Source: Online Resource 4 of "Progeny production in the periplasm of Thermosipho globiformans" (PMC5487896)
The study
The authors follow how spheroids of this anaerobic, heat-loving, Gram-negative bacterium (strain MN14) arise, grow and reproduce, using live high-temperature microscopy plus phase-contrast, epifluorescence and electron microscopy. A spheroid is an outer membrane enclosing a periplasm and one or more cells; 'cell' here means the cytoplasmic membrane and what it surrounds.

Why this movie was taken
It is part of the live description of growing spheroids, from the same source recording as a time series of one spheroid. Cells were pre-cultivated for 1.5 h at 68 °C in a sealed anaerobic chamber, then filmed at or just beneath the coverslip at about 65 °C. Single panel, transmitted light without phase contrast, 40x objective as standard; no stain or fluorescent marker, so colours are not labels. Playback is 20 times real speed; no clock is printed, and the real frame interval and start time are not stated. Scale bar 10 µm.

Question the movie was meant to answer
What is the three-dimensional form of the contents of a living spheroid, how are they placed relative to the outer membrane, and does their position or appearance change over time?

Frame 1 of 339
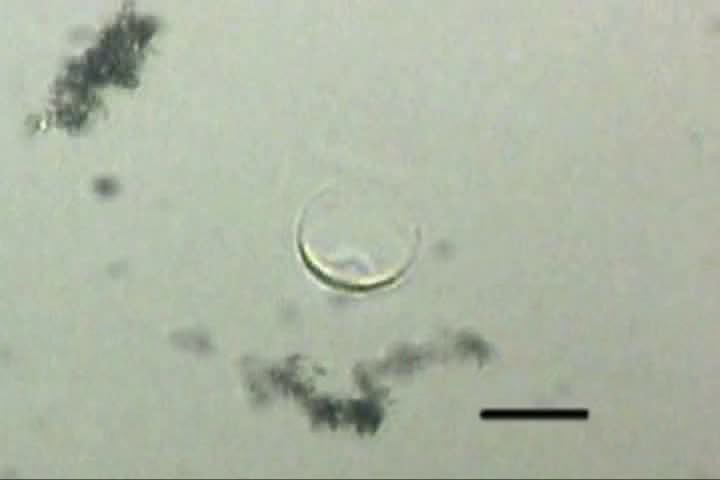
This spheroid is a greatly enlarged bacterial envelope: the outer membrane has ballooned away from the cytoplasm and encloses a spacious periplasm. In other Thermotogales, the sheath-like outer envelope, or toga, already stands off the rod's poles, and a spheroid takes that separation to an extreme. The cytoplasm, bounded by its own membrane, holds the ribosomes, DNA and metabolic machinery. Growth therefore has to coordinate two surfaces, the cell itself and the much larger outer membrane around it.

Here the outer membrane forms a nearly circular outline about 11–12 µm across, suggesting that it is evenly distended. Most of the interior is as clear as the medium, as expected of dilute periplasm. Strongly refracting material is confined to a crescent along one side, tapering at both ends, and is probably dense cytoplasm pressed against the inner face of the outer membrane. A small, fainter fold or lobe rises from it into the periplasm.

In this unstained optical section, a crescent could be a curved rod, several cells or a cup-shaped sheet seen edge-on, and defocus may exaggerate its thickness. Rotation or a shift in focus could separate these, and time will show whether the contents stay anchored, slide or change shape.

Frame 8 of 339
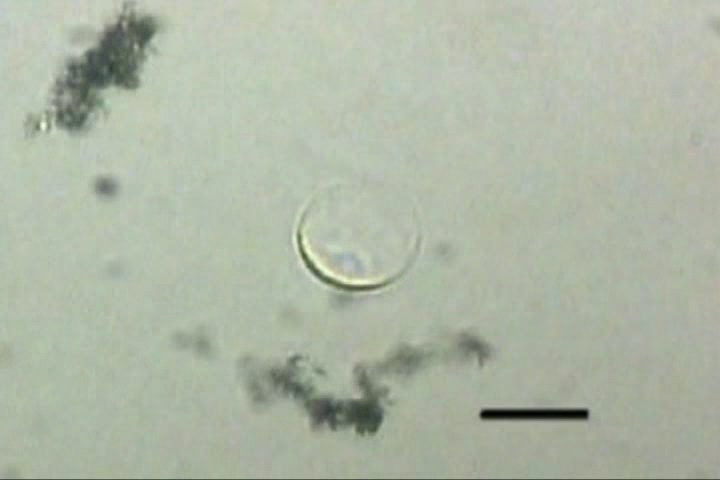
The contents appear to be turning slightly while staying against the outer membrane. The dense crescent shifts a little way around the rim, reaching further up one flank and thinning at the other end. The lobe inside it shifts the same way, changing from a smooth arch to a smaller, patchier form. Because they move together, the lobe and crescent are probably parts of one curved body, perhaps a cup-shaped sheet whose far edge or inner face is coming into view, though separate cells remain possible.

The outer membrane keeps its size, position and round outline, so there is no visible growth or collapse. At ordinary video rates this interval covers only seconds of real time, which fits passive thermal turning or gentle flow better than growth. The smooth outer membrane offers no landmark, so the whole spheroid may be rotating, or the cells may be sliding along its inner face. The nearby debris stays put, which argues against stage drift, though a slight focus change could contribute to the lobe's altered look.

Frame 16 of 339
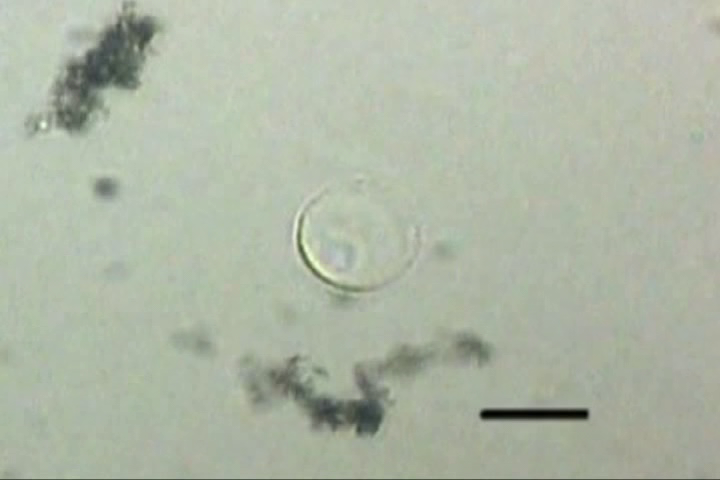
The cell layer appears to be tilting from edge-on toward face-on, revealing that it lines more of the outer membrane than the first view suggested. The heavy crescent thins and weakens along the bottom, while a fine refracting line now runs up one flank to a small knob at the top. On the opposite flank, a short doubled line separates from the rim. These could be the margins of a curved sheet, with mostly bare outer membrane between them. The inner lobe moves away from the rim and becomes a compact, outlined patch, probably a gap, fold or thicker part of the layer turning into view.

This favours a thin, cup-like layer over a single curved rod, and makes my "confined to one side" description too narrow; closely joined cells could look similar. The outer membrane stays the same size and shape, so turning explains the gradual shift better than growth. Some focus change remains possible.

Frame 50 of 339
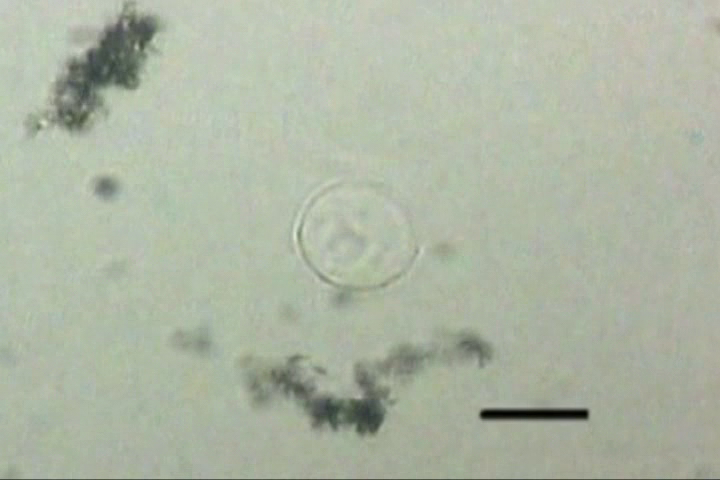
The contents turn enough for the dense material to lie across the spheroid's interior instead of edge-on in a crescent. Nearly all of this happens early: the heavy crescent fades to a thin line while the compact patch moves about 1 µm toward the centre, and by about frame 30 the turn has largely stopped. Over the remaining frames the patch moves only about 0.2 µm. It resolves into a pale area with a darker, ring-like border and fainter patches around it.

The early turn is only about 20°, judged by how the pattern shifts across a sphere. A solid rod should keep much of its contrast through so small a turn, whereas a thin layer refracts strongly only where it is seen edge-on, so this supports a sheet lining the outer membrane. On the side away from the dense part, a faint contour runs inside the outer outline and may be the sheet's free margin. The ring could be a hole or thin spot in one cell, a fold, or a boundary between neighbouring cells; this view cannot decide.

The outer membrane keeps its size and near-round outline, so the contents have probably been reoriented, not dispersed or lysed. The surrounding debris stays about equally sharp, making a large focus change unlikely. Whether the whole spheroid turned or the cells slid inside it is still unresolved.

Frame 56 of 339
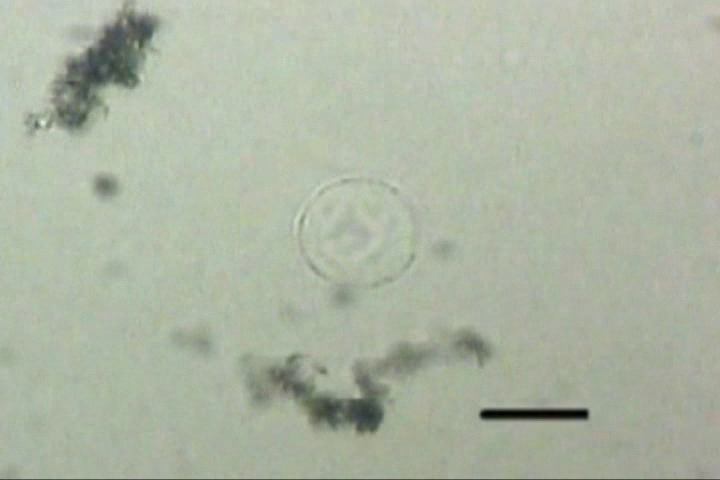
The cell layer makes a quick further turn toward face-on, within only a few seconds of real time, and its surface now looks patterned instead of uniform. The ringed patch moves most of a micrometre closer to the spheroid's centre and becomes an angular dark area, bounded by pale bands with several smaller dark patches around it. The pattern moves as one piece, so the layer is turning more than it is changing form.

The rim changes at the same time. The heavier flank thins to a fine, broken line, while the formerly open side gains one, so a thin edge now runs almost all the way round. A bowl-shaped layer whose margin nearly reaches the spheroid's widest circumference would look like this when viewed almost straight on.

Several patches separated by bands make one isolated fold or hole less likely than I allowed earlier. The layer is probably either a perforated, net-like cell or a set of close-set cells. Without phase contrast, light and dark can swap with focus, so I can't say which areas are cytoplasm and which are gaps. The outer membrane keeps its diameter and still looks intact.

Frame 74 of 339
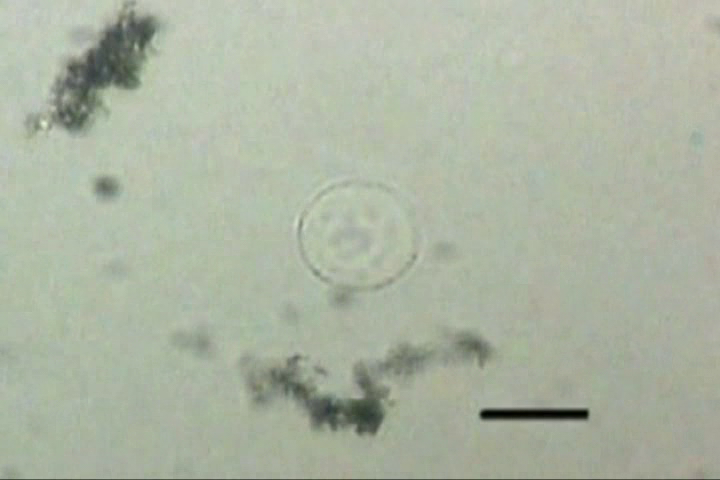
The contents swing slightly back from their most face-on position and then hold. In the first several frames the central dark area moves about half a micrometre back toward the rim, undoing roughly 7° of the turn, and afterwards it stays put. Its pale surround and the smaller patches keep the same arrangement throughout. The central area also looks slightly rounder and its pale bands weaker, but this is subtle and could come from focus.

The persistent pattern suggests that the patches belong to a connected layer or to cells held in fixed relation, since loose cells in a fluid periplasm would probably shift relative to one another. It still doesn't separate a perforated cell from several close-set cells.

A small rebound is compatible with thermal jitter, but holding still afterwards is less expected of a freely turning sphere. Contact with the coverslip may be restraining it, which is a guess. The outer membrane keeps its diameter and intact outline, so there is no visible growth or lysis.

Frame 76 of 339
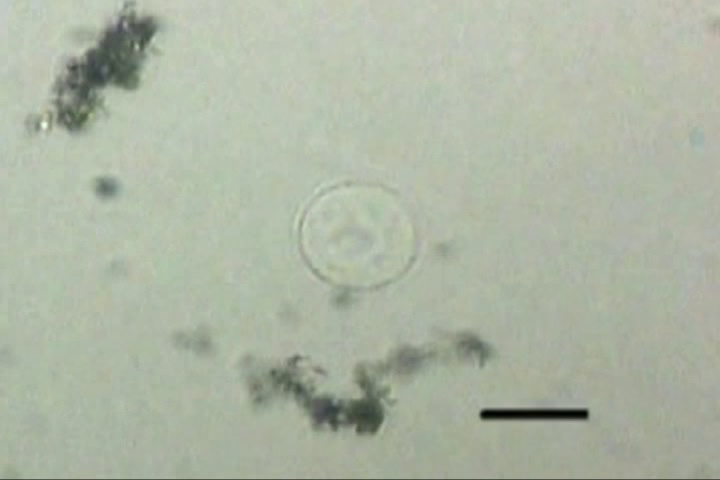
The contents hold their face-on position: the ringed central area, its pale surround and the smaller patches keep the same arrangement, with no measurable turn or slide along the outer membrane. The central area looks a little fainter and its border less distinct, but a change this small over so few frames is more likely focus or image noise than cytoplasm thinning or moving.

The outer membrane also keeps its diameter and unbroken outline. The interval probably covers only a second or two of real time, far too short for visible growth, so this stability says nothing about whether the spheroid is growing. It does fit the reorientation having paused. It neither strengthens nor weakens the choice between one perforated cell and several close-set cells; another tilt that brings the patches toward the rim, edge-on, would be more informative.

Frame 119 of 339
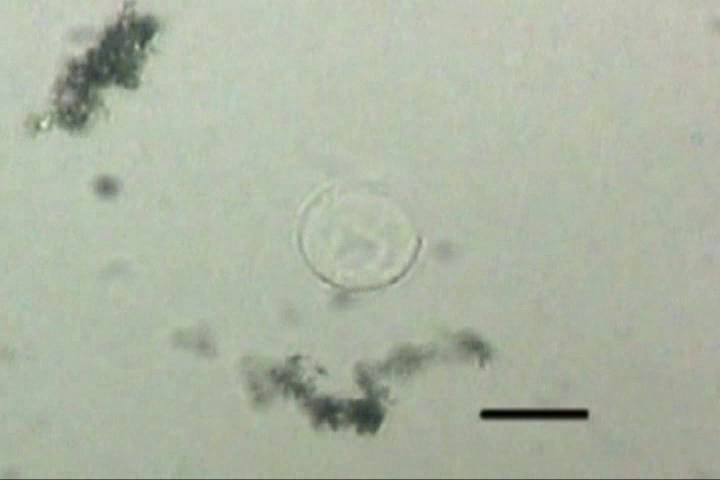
The contents are tilting again, after holding nearly face-on for most of this interval. The central dark area drifts about 1 µm toward the lower rim, carrying its pale surround with it. The rim there thickens, as expected if more of the cell layer is turning edge-on. Most of the change comes late: the dark arc now ends abruptly on one flank, while on the opposite upper flank a short line peels inward from the rim. These are probably the margins of a cup-shaped layer, with its open mouth between them, where only a very faint outline remains.

That faint stretch suggests the outer membrane alone gives little contrast, so the dark rim I called outer membrane was probably largely cytoplasm lying against it. A rupture is less likely, since the rounded form and size persist and nothing spills out.

The drift partly reverses the earlier turn, so slow rocking fits better than permanent settling or firm anchorage. Neighbouring debris stays put and similarly sharp, so stage drift or refocusing is a poor explanation.

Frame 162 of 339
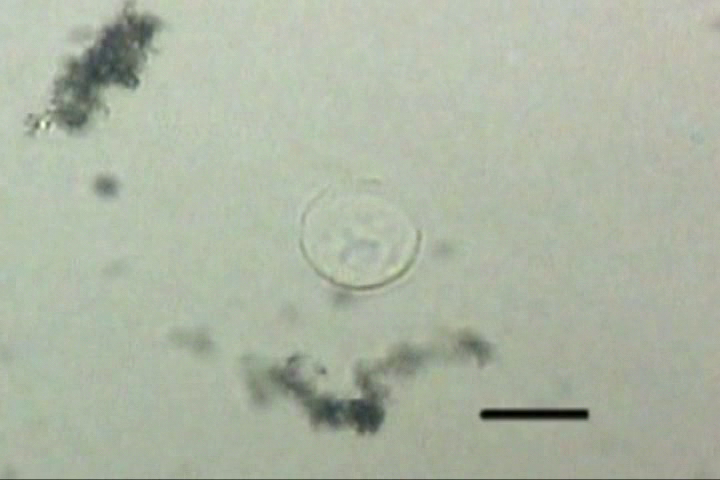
The cell layer finishes its tilt and then holds it. Over the first few frames the patch moves another 0.4 µm or so toward the dense side, a turn of about 10°, and the dark arc reaches further up one flank. After that, the central patch, now an arch with smaller patches around it, stays within a few tenths of a micrometre of its place for nearly half a minute.

Held at this angle, the layer shows its free edge. A faint contour curves across the open side about 1.2 µm inside the outer outline and meets the two ends of the dark arc. That is what the rim of a tilted bowl should do: on the dense side the bowl wall is seen edge-on at the spheroid's outline, and on the other side its margin projects inward. The short line over the open side lies further out, on the outer outline itself, so it is probably a mark on the outer membrane, or something attached to it, instead of the layer's margin.

The lasting gap and unchanged diameter support an incomplete cytoplasmic lining inside an intact outer membrane. The arch may be a thin spot, fold or cell boundary. A thin rod, probably a free cell, appears briefly elsewhere in the field while the spheroid stays put, so the spheroid may be lodged at the coverslip. With the tilt paused, intermittent turning describes the motion better than the rocking I suggested.

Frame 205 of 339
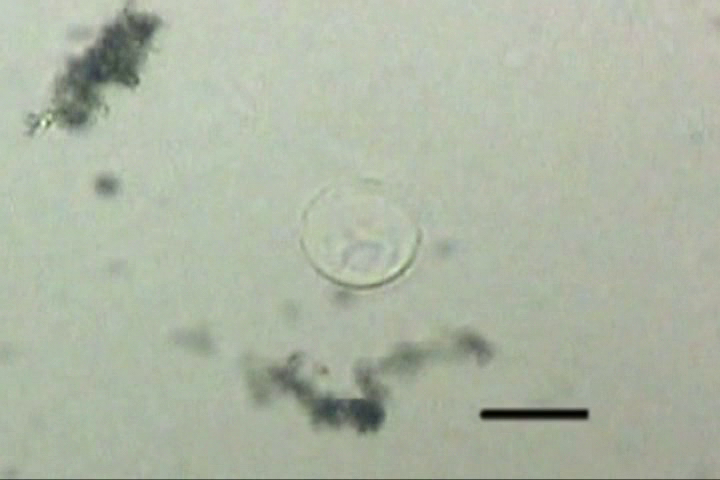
The cell layer holds its tilt for about another half minute of real time. The arch-shaped patch stays within about 0.2 µm of its place, with its open side facing the dense rim, and the whole pattern shifts by only a few degrees. A body this steady is probably being held, since by my rough estimate a free sphere of this size would turn by tens of degrees in that time.

The apparent changes are mostly optical. The dark arc weakens along one flank, its once-abrupt end tapers, and the smaller patches soften, but the debris also loses sharpness over the same frames, so a focus shift explains them without thinning of the cytoplasm.

The faint contour inside the open side persists and still runs toward the ends of the arc, and the short line stays outside it on the outer outline. So the arc ends still fit the places where the bowl's margin leaves the spheroid's edge, with outer membrane alone continuing over the mouth. The arch's persistence suggests a stable feature of the layer, such as a fold, thin spot or cell boundary. The unchanged diameter shows no detectable growth.

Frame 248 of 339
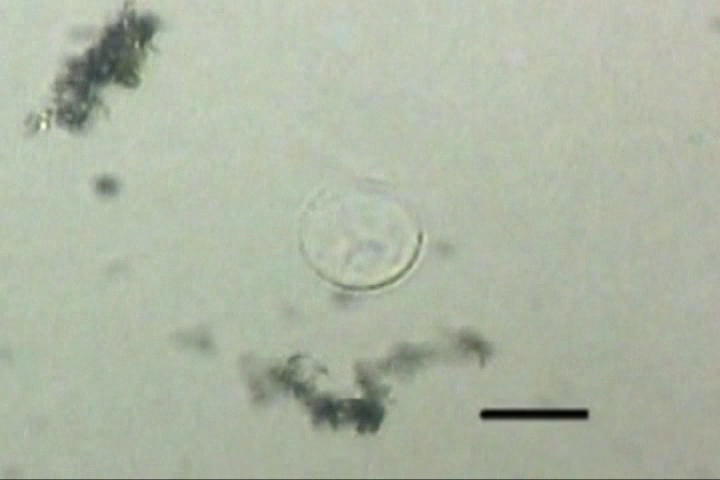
The cell layer rolls slightly around the inside of the spheroid's outline more than it tilts. The arch shifts about half a micrometre sideways toward the flank where the arc ends abruptly, while staying at the same distance from the centre, and the densest part of the arc moves round the same way. This is a change of only a few degrees over nearly half a minute, so the layer is still largely held.

The arch keeps its outline and the smaller patches keep their places around it, so the pattern moves as one piece. The arc looks stronger again and its end sharper, but the debris regains sharpness at the same time, so refocusing accounts for much of that.

With better focus, two lines separate clearly over the open side: the short line on the outer outline, and the fainter contour about 1.2 µm inside it. This fits outer membrane bridging the mouth, with the free edge of the cell layer beneath it. The spheroid's size is unchanged, with no sign of rupture.

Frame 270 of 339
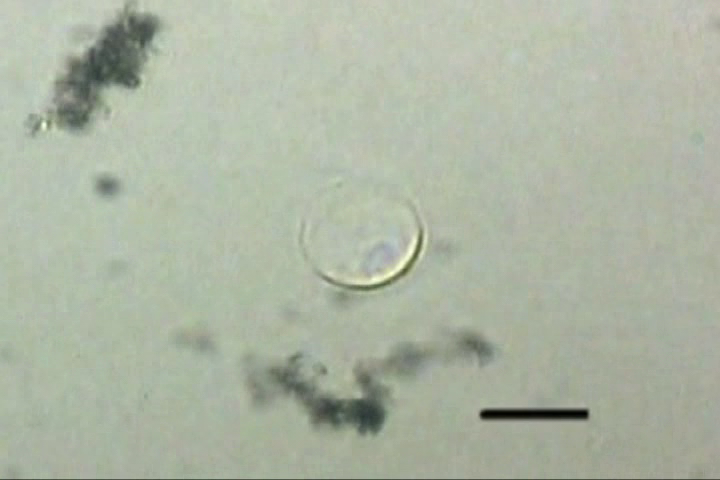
The whole spheroid now appears to turn, in the fastest sustained movement for some time. After a nearly still start, the patch moves about 1 µm toward the dense flank in roughly ten seconds of real time, and the pattern around it rotates with it by about 30°. The adjacent rim thickens and gains a bright inner border as more of the bowl's wall comes edge-on, and the arc's end creeps further round the outline.

The short mark on the outer outline doesn't simply fade. It slides about 35° around the open side, in the same sense and over the same frames as the contents, becoming a small dot. It lies well outside the layer's inner margin, so it is probably carried by the outer membrane. If so, the outer membrane and the cells turned together, which favours a swivelling spheroid over cells sliding inside a fixed envelope. The mark's nature is unknown, so a strand or fleck attached to the cell layer is not excluded.

The linked changes support a bowl-like lining that keeps its form as it turns, partly recovering the crescent seen at the start. The arc end moves because the margin crosses the outline at a new place. Debris stays in place, and the spheroid's diameter is unchanged.

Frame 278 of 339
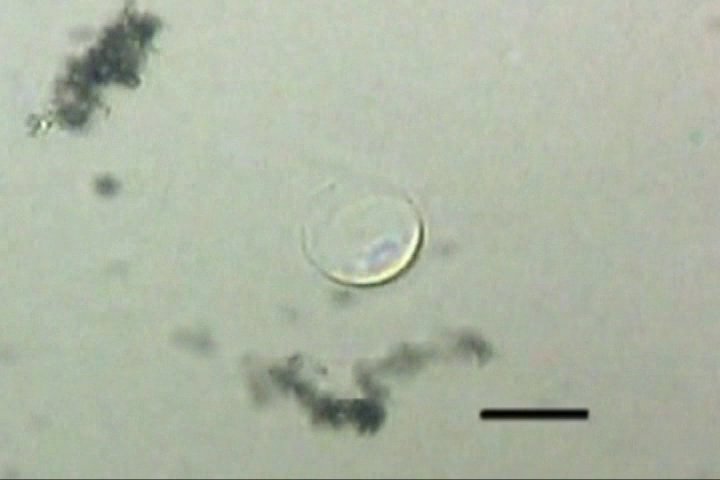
The spheroid continues the same turn more slowly, now mostly rolling about the line of sight. The patch moves about 0.4 µm along the dense rim without getting closer to it, and flattens into a narrower, slanted streak with bright spots beside it. A surface feature near the edge of a curved layer should look like this, whereas a free body in the periplasm need not. The dot on the outer outline moves about 10° further round, matching the roughly 10° turn of the contents, so outer membrane and cells still appear to move together.

The faint inner contour arches clearly across the open side, well inside the weak outer outline. It is probably the free margin of the bowl-shaped layer, with mainly periplasm between it and the outer membrane, although an out-of-focus rim could look similar.

The spheroid's size and rounded form are essentially unchanged over what is probably only about five seconds, so reorientation explains this better than growth or cytoplasmic remodelling. The debris starts to soften toward the end, so focus may add some contrast to the arc.

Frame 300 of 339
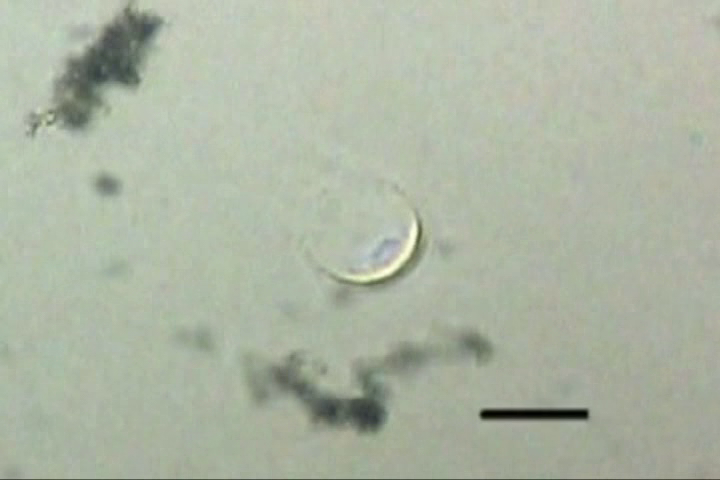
The cell layer has almost stopped turning, with its dense side edge-on, so the view again resembles the opening crescent. The patch stays within a few tenths of a micrometre of its place and remains a compact, slanted outline. The net turn is only about 5°, and the dot on the outer outline creeps a little further round in the same sense. The patch's persistence through the return supports a fixed feature of the layer, such as a fold, thin spot or cell boundary.

The larger change in appearance is optical. The arc gains a broader bright inner border and a soft dark outer edge in the first half of the interval, just as the debris loses about a fifth of its sharpness. A shift in focus explains this, and neither further tilt nor thicker cytoplasm is needed.

The same defocus weakens the opposite flank to a few specks and makes the inner contour harder to see, so its fading says little about the layer's margin. An intact outer membrane over the mouth is inferred from the steady curvature of the arc and the absence of collapse, and the full diameter can no longer be measured as reliably.

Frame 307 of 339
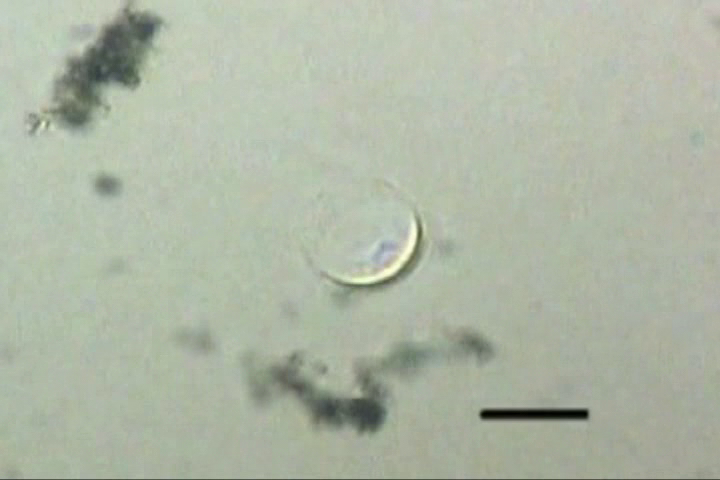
The cell layer has nearly paused with its dense side edge-on. The thick arc keeps its position, length and bright inner border, and the patch stays beside it without measurable drift. The patch's outline changes slightly, from a closed, slanted loop to a more broken streak. That could be a last small increment of tilt, but it is close to the variation expected from focus or image noise, so it doesn't show cytoplasm being remodelled.

The upper flank opposite the dense side is a little easier to follow as a thin line continuing the arc's curve. This modestly supports an intact outer membrane over the sparsely lined region, although the line could also include the layer's thin margin. A faint fringe just outside the thick arc is probably optical, so I wouldn't read it as membrane separating from the cell.

The pause again fits intermittent turning of a lopsided lining that keeps its form. Over probably only about five seconds, the lack of visible growth is uninformative.

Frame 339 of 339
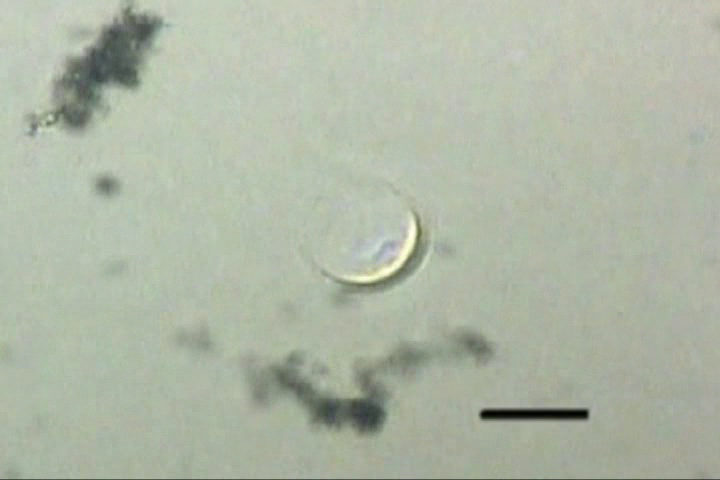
The cell layer ends the movie nearly still, with its dense side edge-on against the outer membrane. The patch stays beside the thick arc and narrows only slightly to a slanted streak, and the pattern turns by only a few degrees. The arc keeps its length and bright inner border. Its dark outer edge and fringe broaden toward the end, and because the debris stays softer than earlier and varies in sharpness, refocusing explains this better than thicker cytoplasm or membrane lifting away. The thin, broken line over the open side persists, fitting an intact outer membrane there.

Across the movie, the contents go from crescent to patterned face and back to crescent, and over short intervals the pattern moves as one piece. That best fits a thin, bowl-shaped lining covering somewhat less than half of the outer membrane's inner face. It changes orientation more than form, and mostly in short turns separated by long pauses. The dot on the outer outline moved with the contents during the last large turn and now stays almost fixed as they do, which favours the whole spheroid swivelling over cells sliding inside it, though one mark of unknown nature is limited evidence. Still open is whether the lining is one perforated cell or several close-set cells. No growth, division or lysis is visible.

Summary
This spheroid is an outer membrane, about 11 µm across, around a roomy periplasm with thin cytoplasmic contents against part of its inner face. The separated surfaces let the outer membrane stay round where little or no cytoplasm backs it. Times assume 30 frames per second, making the movie about 4 minutes of real time.

The contents begin edge-on as a dense crescent (frame 1). By about 37 s (frame 56) they have turned face-on, showing dark patches between pale bands while the crescent thins to a fine, nearly complete rim. They swing back slightly and hold, then tilt by about 1 min 22 s (frames 105–123), leaving an incomplete arc that persists for more than a minute (frames 123–250). A turn of roughly 45°, mostly in 10–15 s (frames 255–277), thickens the arc, and the contents end as a crescent (frame 339). That crescent sits about 70° further around the rim than the first, so the motion was not simple back-and-forth rocking. Some late thickening of the arc is a focus shift. I saw no growth, division or lysis.

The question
The movie answers this largely. The contents best fit a thin, bowl-shaped layer lining somewhat less than half of the outer membrane's inner face. Seen straight on, it is a faint patterned disc with a fine rim almost all the way round (frames 56–105). Tilted, it gives a dark arc on one side and, on the other, a free margin that curves about 1.2 µm inside the outer outline and meets the arc's ends (frames 124–258). Turned further, it becomes a crescent (frames 1, 270, 339). Its orientation clearly changes, and appearance changes with it. Between successive views the patches shift together as features on a rigid curved surface would, so form probably stays much the same. The movie cannot show whether this is one perforated cell or several close-set cells.

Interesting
The patches and pale bands keep their arrangement during pauses and turns, so the lining may be net-like, or made of cells joined in fixed positions. I am fairly sure of the pattern, unsure of its cause. Membrane and DNA dyes with optical sectioning, or electron tomography, could distinguish these.

The outer membrane probably turns with the contents. A small mark on the outer outline, outside the layer's margin, slides about 60° around the open side (frames 250–310), in the same sense and mostly over the same frames as the contents. I am moderately sure, because it is one mark of unknown nature. A bead or sparse label on the outer membrane would test it.

The spheroid turns in bursts while its centre stays in place. By my rough estimate, a free sphere this size would diffuse several micrometres in 4 minutes and turn by tens of degrees during the long pause, so it is probably held at the coverslip and slips now and then. I am fairly sure of the mismatch, not the mechanism.

The sparsely lined side seems to keep its curvature (frames 270, 339), although its outline is faint. The species was described as forming multicellular spheroids with a defect in peptidoglycan formation (title cited in PMC6395878), so a stiff wall there seems less likely than periplasmic pressure or the outer envelope's own stiffness; this is a guess. Mild osmotic shifts while imaging a labelled outer membrane would test it.

